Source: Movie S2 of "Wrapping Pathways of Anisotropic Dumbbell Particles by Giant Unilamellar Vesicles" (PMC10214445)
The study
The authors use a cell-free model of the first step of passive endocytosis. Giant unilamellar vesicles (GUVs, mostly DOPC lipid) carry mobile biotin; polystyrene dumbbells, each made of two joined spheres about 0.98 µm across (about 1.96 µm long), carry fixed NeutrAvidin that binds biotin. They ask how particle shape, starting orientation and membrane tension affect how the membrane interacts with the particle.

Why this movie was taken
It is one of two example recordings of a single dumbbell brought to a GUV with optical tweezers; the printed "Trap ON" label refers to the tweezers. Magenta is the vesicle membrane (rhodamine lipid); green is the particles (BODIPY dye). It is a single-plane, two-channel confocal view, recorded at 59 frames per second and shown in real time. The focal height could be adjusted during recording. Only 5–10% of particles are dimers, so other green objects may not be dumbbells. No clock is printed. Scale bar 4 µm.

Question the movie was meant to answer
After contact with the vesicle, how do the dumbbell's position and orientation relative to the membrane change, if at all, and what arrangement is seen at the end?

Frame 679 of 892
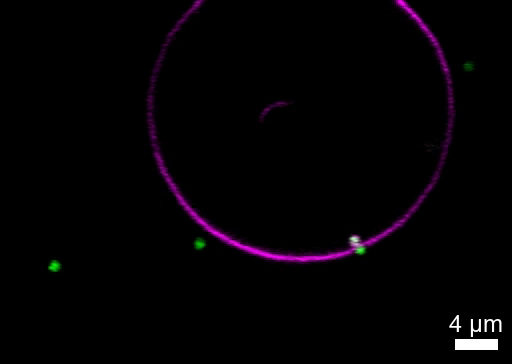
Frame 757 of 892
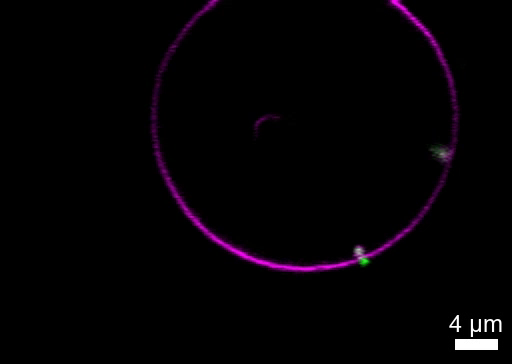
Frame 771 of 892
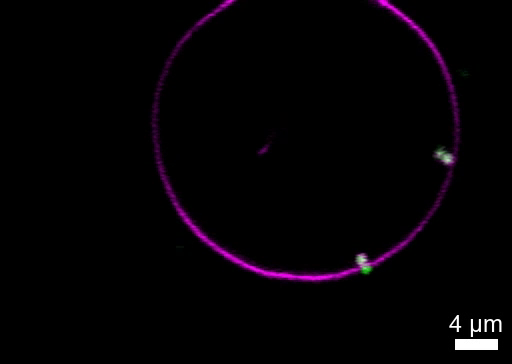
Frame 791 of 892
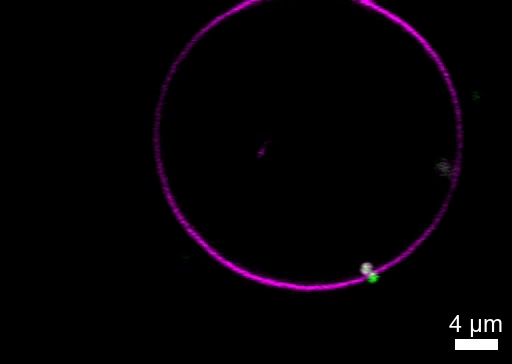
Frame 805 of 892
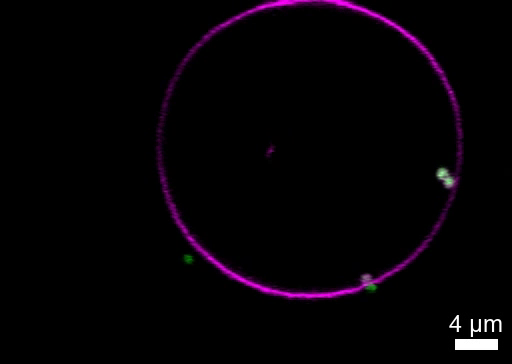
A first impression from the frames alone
Wrapping goes quickly over one lobe, then stalls at the waist and eases slightly outward. Frames: one lobe enters the lumen and gains rhodamine over about 2–3 s. From frame 622 the dumbbell then stands across the bilayer with a rhodamine-coated inner lobe and a largely bare outer lobe. The notes measure a maximum depth near 0.9 µm, followed by an outward return of about 0.1–0.2 µm. Established knowledge: passing a concave waist costs bending energy, and drawing in area costs tension. Inference: the small reversal fits a membrane front fluctuating about an energy minimum better than a slow monotonic advance. About 4.5 s cannot separate a true equilibrium from a long-lived barrier state, or from pinning by poorly coated polymer.

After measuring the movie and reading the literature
Half-swallowed double bead stalls, then shifts slightly outward
A vesicle wraps one half of a two-bead particle and stops near its narrow waist, as the authors report; in this one recording the particle then sits about 0.15–0.18 µm further out by the end, a small shift that may be a relaxation or only a slow wobble.

First, the limits. The outward shift rests on one dumbbell in one movie. The tests that would settle it (repeat particles, z-stacks, minutes of recording, changed tension) cannot be run. The two I could run were indecisive: the control dumbbell was too noisy, and a no-trend model with 0.74 s memory produces a slope as large in 6.3% of runs. That replaces my earlier, overconfident surrogate test.

What is seen is clear. After release, the dumbbell turns and sinks. Its midpoint moves from half a micrometre outside the membrane to about 0.3 µm inside in roughly 200 frames. From frame 617 it stands upright with one coated lobe inside and a largely bare lobe outside, in 137 of 138 kept frames. This stall is real, and it is what the movie was published to show. The paper describes the half-wrapped end state, the slowing at the waist and a neck-bending barrier, and Figures 2b and 3D show the arrangement. The cause comes from the authors' simulation and theory, not from this movie.

The first reader's small outward return is also in the pixels. The midpoint averages -0.36 µm before frame 680 and -0.18 µm after frame 800, or -0.36 and -0.20 in bright frames. All six membrane windows agree. Along the particle's own axis the magenta edge retreats from 0.58 to 0.36 µm while the green edges stay still, and the inner coat does not dim, so bleaching is not the cause.

Its meaning is open. Trend models fit better than none, and focus covariates do not remove the trend. Yet a single step at frame 738, or a dependence on where the vesicle lies in the field, fits about as well, and the slopes before and after that frame are each weak. The vesicle begins to shift at just that time. Estimated focus bias is 0.04–0.07 µm, less than the shift, but it assumes the geometry.

Relaxation after a slight overshoot is my leading reading at about 35%, a slow fluctuation, the reader's view, about 30%, and an effect of sample motion or focus about 25%. The first would qualify the paper's statement that this state is reached without overshooting and recoil; its 5 s averages could not show so brief an event. Against it, Figure S6b shows slow inward drift at late times. Overshoot itself is reported in the paper for fully wrapped dumbbells and cited for spheres. The main finding is therefore already published; the remainder is a lead, not a result.

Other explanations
1) Slow fluctuation about a minimum, the first reader's view: about 30%; allowed at p=0.063 with 0.74 s memory, though disfavoured by AIC. 2) Effect tied to sample motion or refocusing near frame 736–740: about 25%. For: best step falls there; another dumbbell comes into focus about frame 757. Against: estimated bias for 0.3 µm defocus is 0.04 µm and 0.07 for 0.5 µm (geometry assumed); the shift persists after motion stops; a check apparent-radius coefficient is nil. 3) Contour or channel-registration error: about 10%; axial magenta edge and all contour windows argue against it, but video chroma compression limits the edge measure. 4) Pinning by uneven coating or a change of tension: could set the stopping point; untestable here. 5) Steady inward creep: not seen in this window.

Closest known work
PMC10214445 (opened): same stall, state and mechanism; reports overshoot and recoil for a fully wrapped dumbbell and cites it for spheres, but denies it for the one-lobe state. Left as possibly new: only the small outward return in the one-lobe state, n = 1. PMC11025115 (opened, passages): rods on vesicles with partially wrapped and metastable states; different shape, reversible adhesion. PMC12636076 (opened, passages): vesicle-by-vesicle engulfment with partial wrapping; no recoil in the passages returned. PMC10372639 (searched inside, no match for dumbbell, overshoot, recoil, metastable). PMC9933614, PMC9101053: abstracts only.

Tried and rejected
First tracking run failed from a wrong start position, fixed in a check. Right-hand fully wrapped dumbbell as focus control: 22 usable frames, slope -0.002±0.077 µm/s, too noisy to decide. Time base from free beads: estimates disagree (0.9–1.2 vs 0.11–0.14 µm²/s; shared motion in the first, near-static full-length tracks in the second), so 59 fps real time is unverified. Surrogate test of a check withdrawn in favour of a check. Bleaching rejected: the inner coat stays bright. No repeated frames; one difference outlier coincides with the label change near frame 337. Tests that would decide and cannot be run here: longer recording, repeat dumbbells, z-stacks during the stall, tension change.

